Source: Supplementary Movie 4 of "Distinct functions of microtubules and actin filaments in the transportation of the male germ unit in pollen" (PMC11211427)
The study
The authors film living Arabidopsis thaliana pollen grains and tubes carrying fluorescent markers, and use drugs and mutants to test what the cytoskeleton and its motors do in moving the male germ unit, which is the vegetative nucleus (VN) plus two sperm cells. The VN is used to represent the whole unit.

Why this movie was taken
It is a drug washout experiment. Pollen tubes were treated with oryzalin, which depolymerizes microtubules, then moved to oryzalin-free medium; 0 s is the time of transfer. Magenta is mCherry-MBD, a microtubule marker; green is H2B-GFP, which labels the VN. Sperm cells are not labelled. Three stacked rows show the same field: magenta alone, green alone, and the merge. The printed clock runs from 0 to 3680 s; the exact frame interval for this movie is not stated. Scale bar 10 µm. White arrows and arrowheads are the authors' annotations.

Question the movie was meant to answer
After oryzalin is removed, what happens to the microtubule signal, where and when, and how does the VN move and change shape over the same period?

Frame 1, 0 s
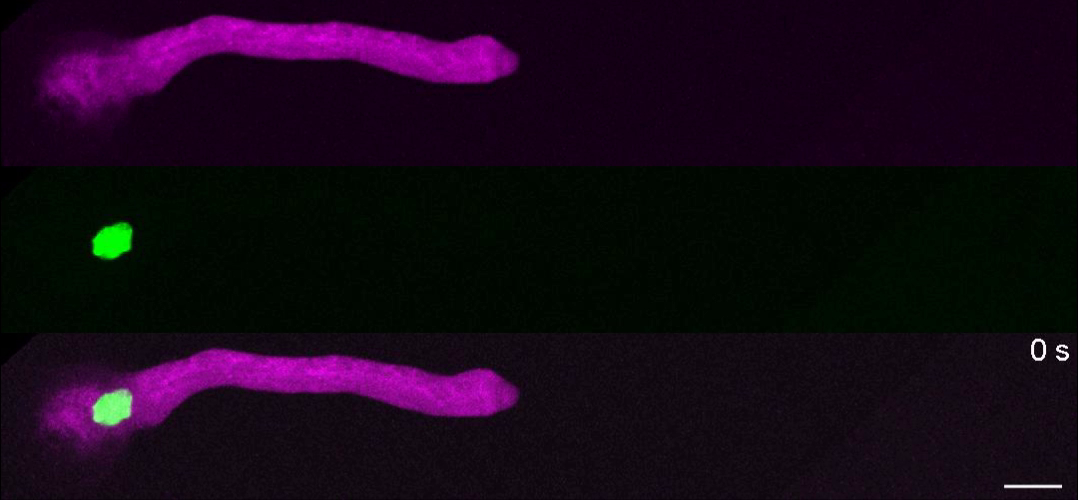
A pollen tube is a single vegetative cell that grows at its tip and carries the two sperm cells to an ovule. Its nucleus, the VN, normally enters the tube and travels with the sperm as the male germ unit, staying some distance behind the growing apex. In pollen tubes generally, actin and myosin drive most organelle streaming, while microtubules lie mainly as lengthwise bundles in the shank; their part in moving the germ unit is less settled. Oryzalin binds tubulin dimers and blocks polymerization, so washing it out should free tubulin to reassemble and show whether VN behaviour changes as microtubules return.

At transfer, the cell appears to lack an organized microtubule array: mCherry-MBD fills the tube cytoplasm almost evenly, with no clear filaments, as expected for a binding domain that has lost its polymer, although very fine microtubules could escape detection. The cell has nevertheless built a tube about 65 µm long, while the VN still sits at the grain end, near the tube's base. It is compact and slightly angular, roughly 6–7 µm across, without the stretched form expected of a nucleus being pulled into the tube. Microtubule loss may have delayed its entry, but one frame cannot show whether it is stalled.

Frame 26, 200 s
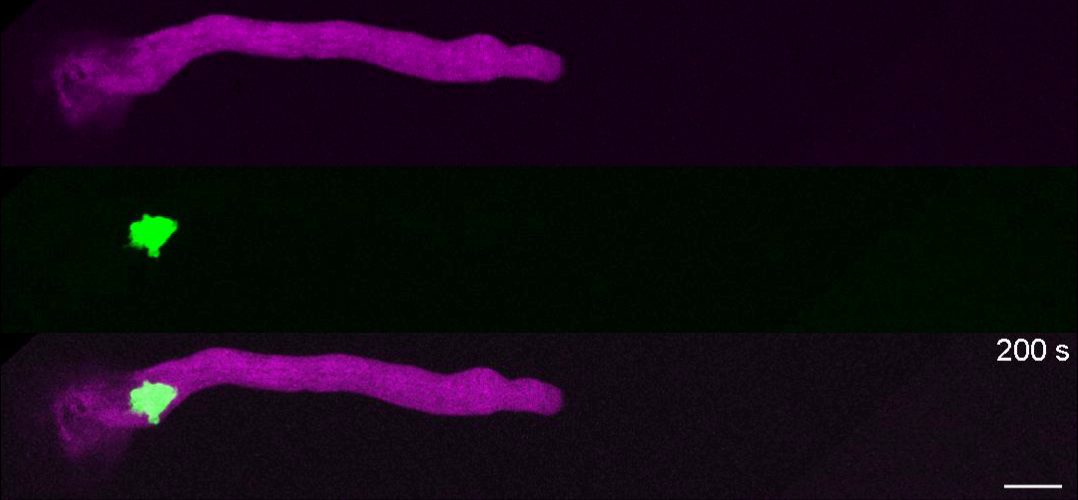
The VN moves into the tube base, but unevenly and before a clear microtubule array has returned. It shifts about 7 µm from the grain end: it stretches along the tube with a pointed leading end by 120 s, slips back and shortens by 160 s, then advances again, broad with small projections, by 200 s. Such tugging and recoil suggests a deformable nucleus under competing forces. Actin and myosin could supply them, either by motors acting on the nuclear surface or by drag from streaming cytoplasm; in other tubes filmed for this study the VN moves in the same direction as the vesicles around it. Neither actin nor streaming is visible here.

The mCherry-MBD signal stays diffuse. Faint lengthwise streaks in the shank at 200 s are no stronger than the texture at transfer, so they are probably lanes between organelles and cannot be credited with this movement.

The apex extends steadily by about 8 µm (roughly 2.4 µm/min) as a narrower extension from the swollen former tip, probably reflecting refocused secretion after the transfer. The VN therefore barely keeps pace with the tip.

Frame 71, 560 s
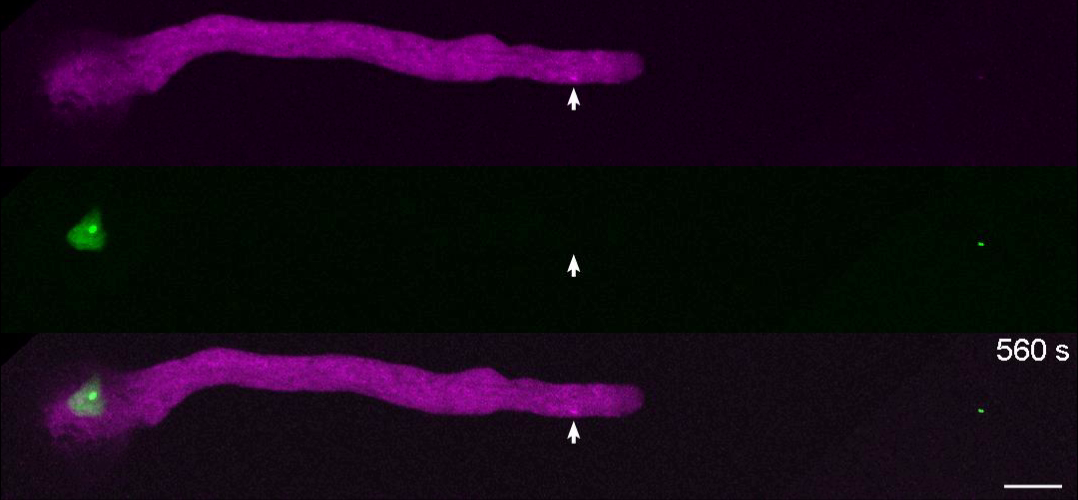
The VN fails to hold its entry and returns to the grain, while the first localized microtubule signal appears near the growing tip. The nucleus is still at the tube base at 240 s, with sharp corners. By 320 s it is slipping back, and at 360 s its body lies grainward while a thin, hooked process still reaches into the tube, as if one point remained tethered or pulled. At 400 s two shorter prongs point into the tube; both are gone by 440 s, and the VN then moves about 6 µm in 40 s, ending compact inside the grain. Its dimming at 480 s probably reflects a shift out of focus. From 280 s the nucleus also carries a small, bright H2B-GFP bead, first on its grainward side and later over the body, probably a dense lobe of the nucleus. The earlier advance was therefore a transient excursion, not committed entry.

The apex meanwhile adds about 14 µm at an unchanged rate, so tip growth does not depend on the VN following. At 560 s a small mCherry-MBD focus (arrow) lies at the cortex about 12 µm behind the apex, in tube built after transfer. It may be a short new microtubule or bundle. It is far from the VN, so a direct pull on the nucleus is unlikely.

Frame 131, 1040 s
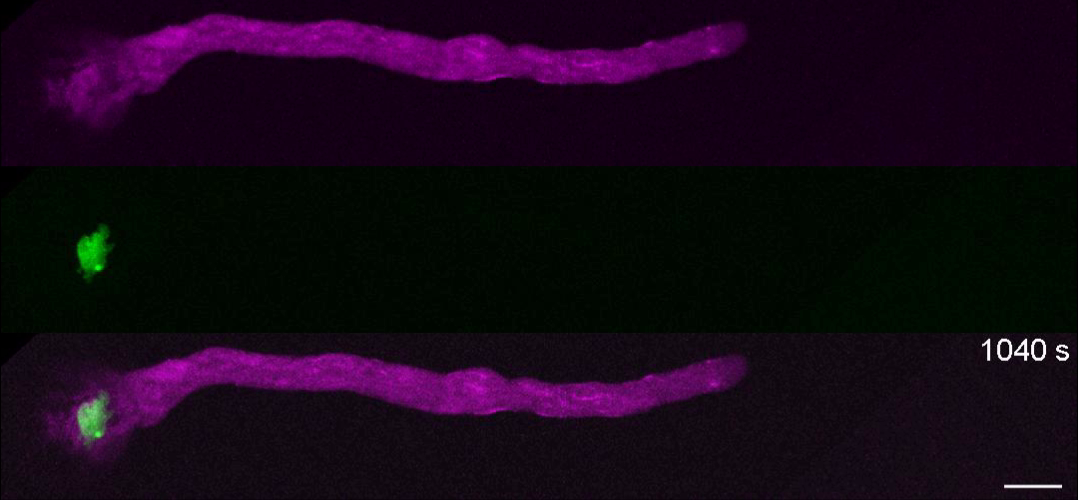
Microtubules are now reassembling, starting in the young tube behind the tip, which supports reading the 560 s focus as early polymer. mCherry-MBD marks other cortical spots about 7–12 µm behind the apex at 640 and 720 s, then several short streaks by 880 s and lengthwise filaments up to about 6 µm long by 960 s. Older shank shows one streak at 720 s, and by 1040 s filaments reach the former swollen tip. The cell probably nucleates microtubules preferentially in the subapical cortex, then elongates or bundles them; drug loss alone would not obviously favour this region. The extreme apex stays free of filaments.

The VN remains in the grain, drifting about 5 µm rearward by 720 s, dimming as it probably leaves focus at 880 s, then shifting about 4 µm tubeward by 1040 s. Its changing outline, from flattened to curved to ragged, suggests continued local forces, perhaps actomyosin, without net transport. No filament visibly reaches it. The tip still grows at about 2.3 µm/min, so the gap widens.

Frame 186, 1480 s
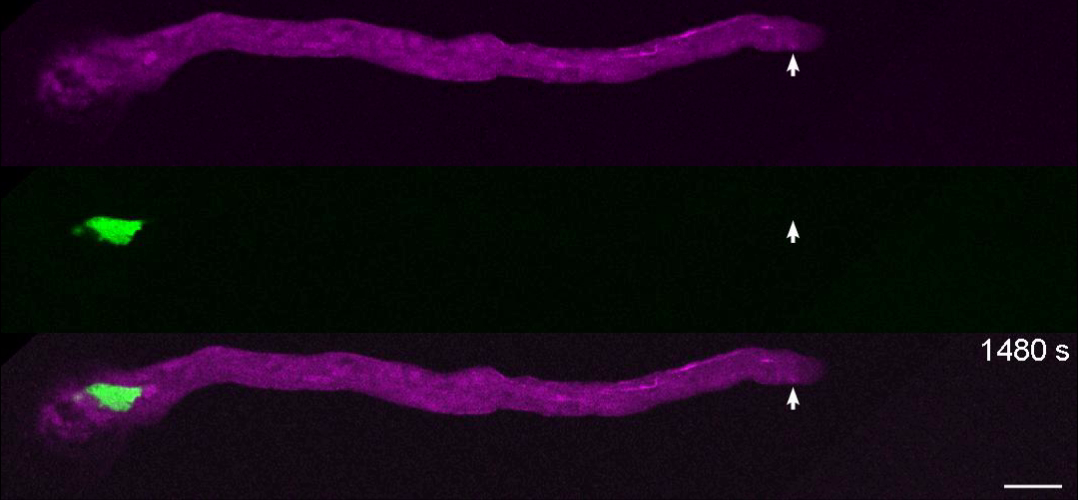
The VN makes a second, deeper attempt to enter the tube and again cannot hold its position. It stays in the grain until 1160 s, then advances about 13 µm by 1320 s; at 1280 s it is stretched to about 18 µm along the tube, and at 1320 s a thin process some 5 µm long still leads it. By 1400 s it has recoiled about 8 µm. At 1480 s it remains near the grain end, angular and elongated. Its bright H2B-GFP bead stays at the grainward end throughout the recoil and trails on a short neck, so the force that led the nucleus inward did not act there. The leading process suggests a pull at one point on the nucleus, while the recoil suggests an opposing force or lost attachment. Actomyosin, directly or through streaming, could supply either; no clear filament connects the VN to the distant array.

Microtubules keep appearing near the tip: successive mCherry-MBD spots (arrows) lie about 5–10 µm behind the advancing apex, so the assembly zone seems to travel with growth. Longer filaments now occupy tube about 13–33 µm back, consistent with elongation or bundling of earlier polymer. The basal shank remains largely diffuse. Tip growth averages about 1.9 µm/min, slightly slower than before.

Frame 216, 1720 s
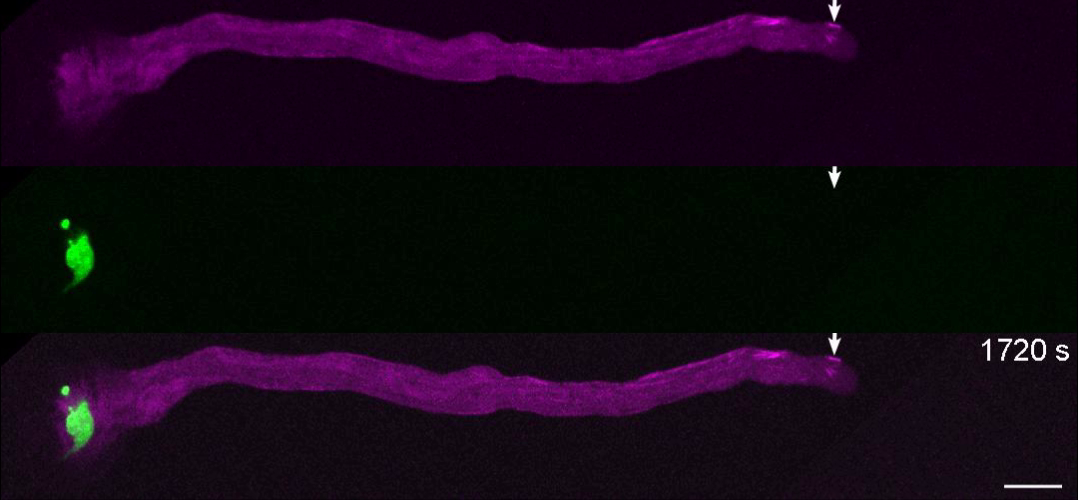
The VN loses its second entry completely and is drawn back into the grain, about 6 µm rearward by 1720 s, while local forces pull it out of shape. At 1560 s its body rounds up but a thin process about 4–5 µm long still points into the tube; this process bends, and by 1720 s the visible tail points away from the tube. The H2B-GFP bead that the nucleus has carried since early in the washout now stands off the body: it projects from the grainward side at 1600 s, sits on a short, fine neck at 1640–1680 s, and lies 2–3 µm from the body by 1720 s. The neck makes it a lobe being drawn out rather than a separate body, although the link is no longer resolved at 1720 s. Pulling at several points, possibly by actomyosin, would explain this better than one steady tow.

Microtubules strengthen at the far end. The subapical cortex gains a bright oblique filament at 1640 s, then a thick lengthwise bundle 12–18 µm behind the apex, with new short polymer about 4 µm behind it (arrow). No clear array reaches the VN, so regrowth here has not rescued its transport. Tip growth slows to about 1.4 µm/min.

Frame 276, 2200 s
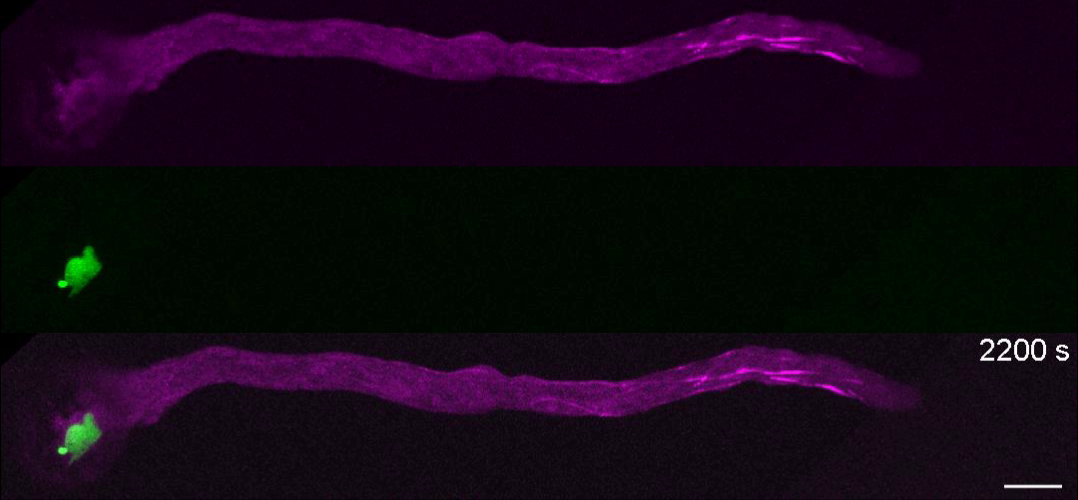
The cell is consolidating its new microtubules into a lengthwise array behind the tip, while the VN turns over in the grain without entering the tube. From 1800 to 1960 s, new mCherry-MBD spots and streaks (arrows) appear about 5–8 µm behind the apex; by 2040 s a thick bundle some 12 µm long lies there. At 2120 s a bundle is sharply kinked, its front end crossing the tube, which suggests buckling under streaming or motor forces. By 2200 s several roughly parallel bundles span about 30 µm, ending about 10 µm short of the apex, with thinner filaments extending back to the former swollen tip. The basal tube stays mostly diffuse; one straight streak about 8 µm long appears beside the grain at 2080 s but is gone 40 s later.

The VN edges about 4 µm tubeward by 1880 s, then drifts back. Its bead is against the body again by 1800 s and passes from the tubeward pole across the body to the grainward side, so the nucleus is probably tumbling; this return is what a tethered lobe, and not a free fragment, would do. Shifting corners still imply local pulling, probably actomyosin. Tip growth holds at about 1.4 µm/min.

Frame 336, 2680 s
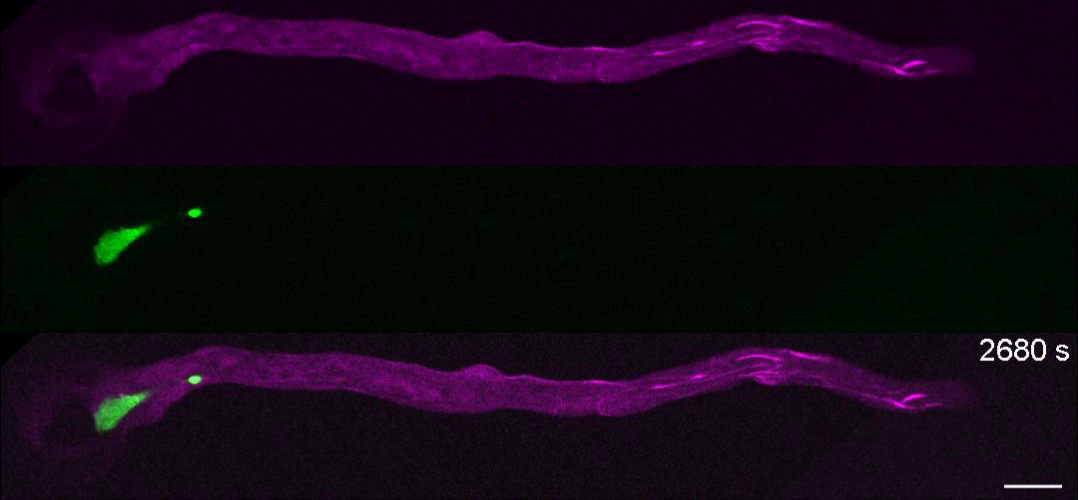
The VN is being drawn toward the tube again, this time with its bead clearly leading. The nucleus jumps about 8 µm tubeward in 40 s, by 2320 s, and slides back by 2520 s, flattened, with the bead at its tubeward end. The bead then advances about 8 µm by 2600 s, pulling the nucleus into a tapered neck, and another 13 µm by 2680 s, while the body follows only about 5 µm. A faint H2B-GFP thread leads from the body toward the bead, now some 9 µm ahead, strengthening the tethered-lobe reading. The site of pulling is probably at or near the bead; its speed of roughly 10 µm/min is compatible with actomyosin or another motor. In Arabidopsis pollen tubes, lipid droplets driven by actomyosin average about 13 µm/min, with or without oryzalin (PMC10346980).

Microtubules now run, though not as one continuous bundle, from near the former swollen tip to about 6 µm behind the apex, with a bright bent bundle at the front. Faint lengthwise streaks also appear in the basal tube at 2480–2520 s, just before the pull, but could be cytoplasmic lanes. Tip growth is about 1.2 µm/min.

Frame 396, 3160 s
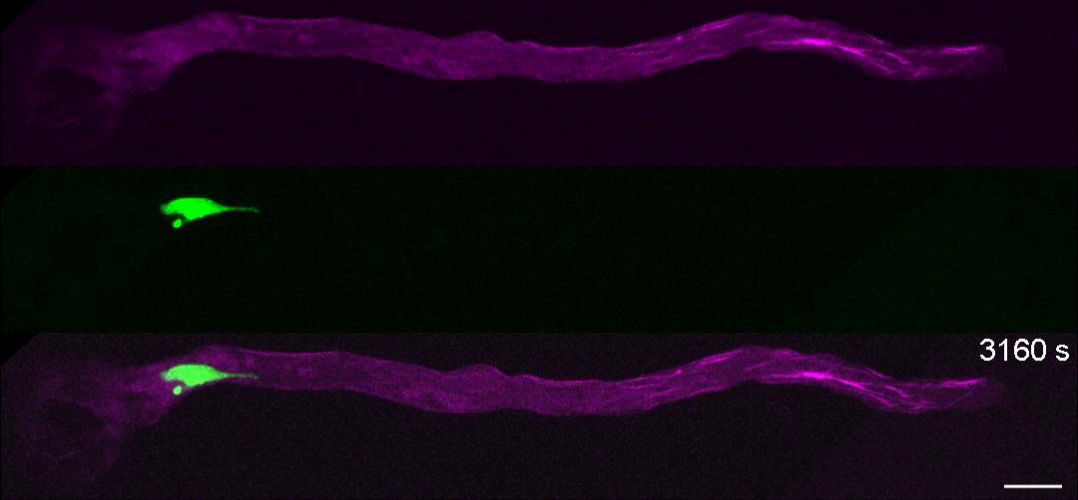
The VN now stays in the tube base for several minutes instead of falling back into the grain, though the forces on it still compete. Its body surges about 12 µm by 2760 s (roughly 9 µm/min), recoils about 8 µm by 2840 s, and then regains most of that distance. The bead leads on a continuous H2B-GFP thread from 2840 to 2960 s, showing that it is a tethered lobe. By 3160 s, however, it lies beside the grainward part of the body while a separate process, about 7 µm long, points down the tube. Pulling is therefore not confined to the bead; the nucleus probably has several attachment sites.

Microtubules consolidate into lengthwise bundles at the far end, and fine filaments come within about 3 µm of the visible end of the tube. That end advances only about 5 µm and hardly moves after 3000 s, but it is faint, so the apex may be leaving the focal plane and its growth cannot be judged. In the basal shank ahead of the VN, a cortical mCherry-MBD line up to about 20 µm long appears at 3040–3080 s and is still there at 3160 s, the first lasting sign of polymer near the nucleus. Microtubules could be stabilizing entry, but timing alone cannot separate that from actomyosin.

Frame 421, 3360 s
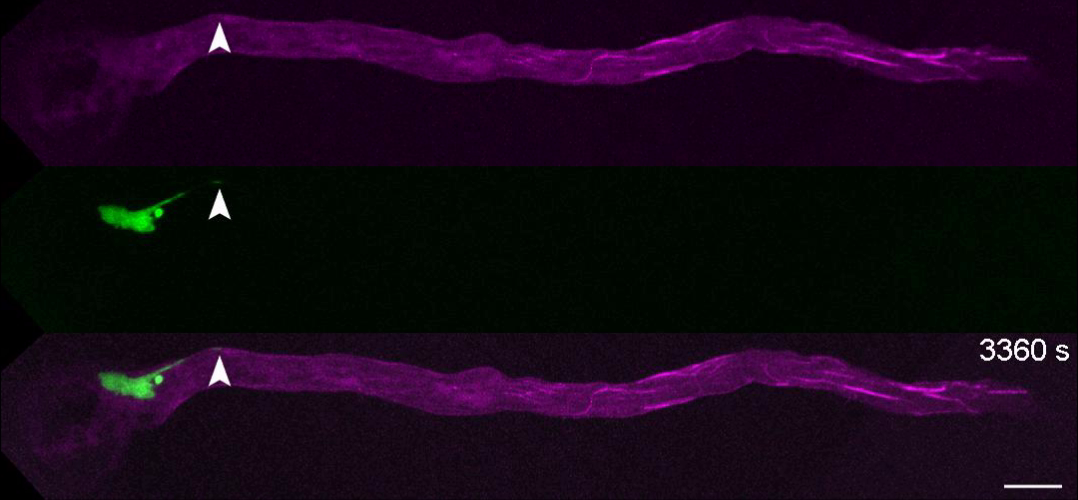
The VN loses its foothold in the tube base, yet it keeps sending a fine process into the tube. Until 3280 s it stays there, arched and briefly split into strands around an unlabelled gap. It then slips back, leaving its body about 10 µm nearer the grain by 3360 s. The bead appears ahead of the body at 3320 s and is back beside it 40 s later.

By 3360 s a straight process of about 5 µm angles toward the cortex, and a faint H2B-GFP fleck lies farther along that line (arrowhead). If the two are joined, the process reaches about 12 µm from the body. The authors mark this point as a contact between the VN tip and a microtubule. The basal cortical mCherry-MBD line is seen until 3240 s and has faded by 3320–3360 s, so only a weak trace underlies the fleck. A microtubule contact would explain a local pull while the body recoils; nearby actin could do the same.

Distal bundles persist, with filaments now clearer back to the former swollen tip. The visible end of the tube lies about 7 µm farther on at 3320 s, a single step while the rest of the tube stays in place, so a change of focus has probably brought more of the apex into view rather than growth having surged.

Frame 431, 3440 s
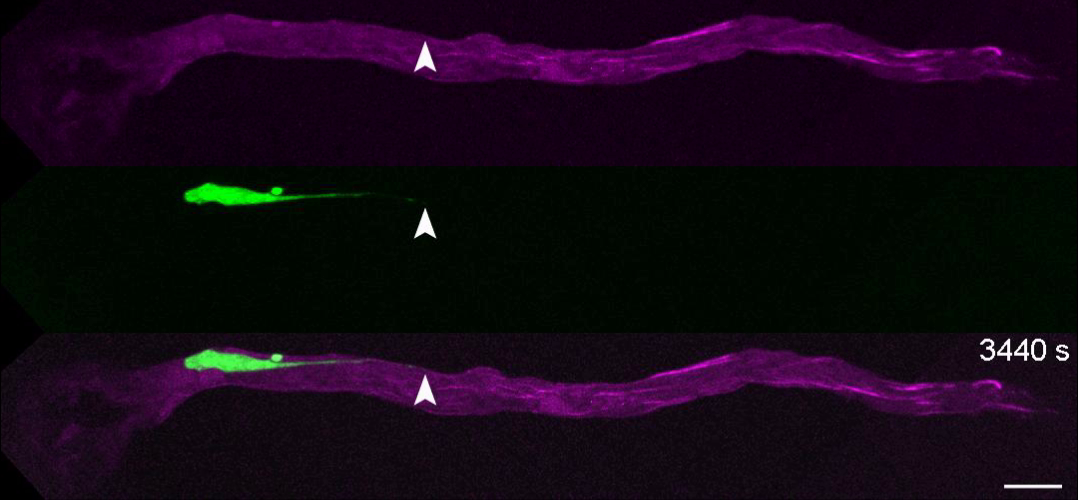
The VN is now being towed into the tube from the tip of one very long, thin process. That tip, marked by a faint H2B-GFP fleck (arrowhead), runs about 34 µm down the tube in 80 s, roughly 25 µm/min in both halves of the interval. The body follows at less than half that speed, its rear leaving the grain end by about 15 µm, so the nucleus draws out from roughly 21 to 40 µm. The fleck and the process advance together, so the fleck is probably the end of the process, with an unresolved stretch between them.

The bead rides beside the nuclear neck, so it is not the site of this pull. The tip travels close to one side of the tube and reaches the edge of the clear microtubule array near the former swollen tip. Its speed exceeds typical plant microtubule growth, favouring a motor. A microtubule motor is plausible, but no distinct mCherry-MBD track follows the whole thread. Myosin remains possible too: the tip moves at about twice the mean speed of actomyosin-driven lipid droplets in Arabidopsis pollen tubes (PMC10346980), and about five times the speed assumed for the kinesin-14 motors proposed to move sperm cells (PMC7921805). Distal bundles persist, one now hooked near the apex.

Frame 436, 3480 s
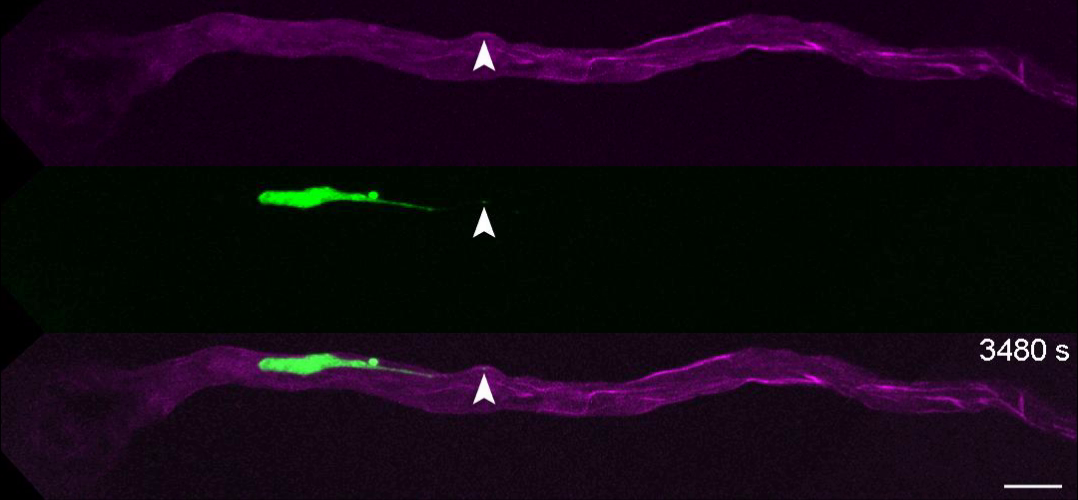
The VN is now moving into the tube as a whole: its body has caught up with the speed of the process leading it. The rear advances about 13 µm in 40 s (roughly 19 µm/min), while the faint H2B-GFP fleck at the front (arrowhead) advances 10–12 µm, so the nucleus stays about 40 µm long instead of stretching further. The bead moves slightly faster, about 17 µm, and the neck fills out behind it as the thread ahead shortens. Tension stored in the stretched nucleus may be pulling the rear along, or additional sites along it may now be engaged by motors.

The leading tip has reached the former swollen tip, close to the cortex, where distinct mCherry-MBD filaments begin. That strengthens the case for microtubule-guided pulling, though no filament can be traced along the whole thread, and actomyosin could still contribute. Distal bundles persist, one sharply bent near the front; the apex has left the field, so its growth cannot be measured.

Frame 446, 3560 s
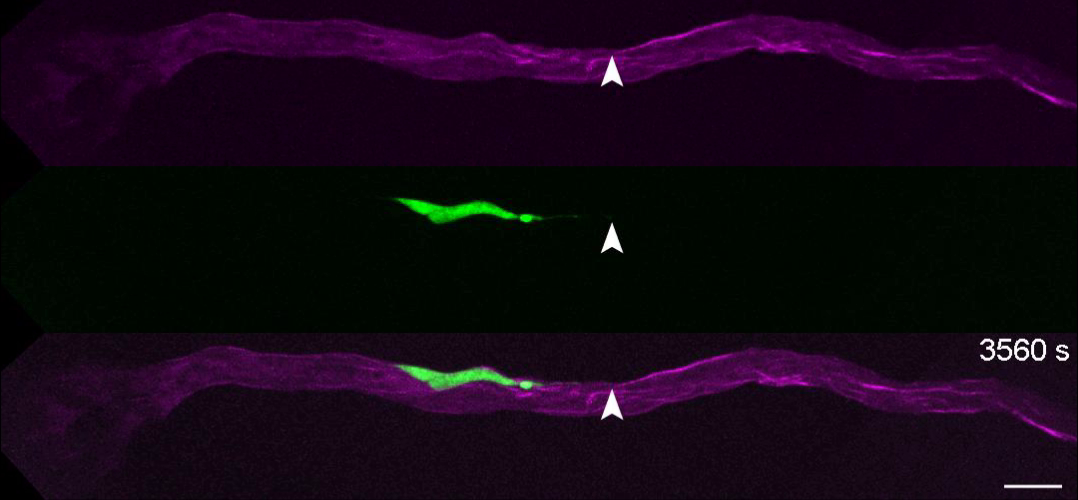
The VN keeps moving into the tube, and its front now lies within the rebuilt microtubule array. The speed match I noted at 3480 s was brief, because the nucleus goes back to stretching and catching up. By 3520 s the leading end (arrowhead) and the bead each advance about 13 µm while the rear moves only 4 µm, drawing out a pointed grainward tail along the cortex; total length rises to about 47 µm. By 3560 s the rear jumps about 19 µm and length falls to about 37 µm. The tail was probably held by drag or an attachment that then gave way, releasing stored tension forward.

The bead passes the former swollen tip, and the body bends into the bulge there. Distinct mCherry-MBD filaments lie beside the bead and around the thread ahead. Sustained advance without recoil into the grain fits microtubule-guided pulling, although actomyosin could contribute and the thread's far end is barely detectable. The kinked distal bundle has straightened or been replaced.

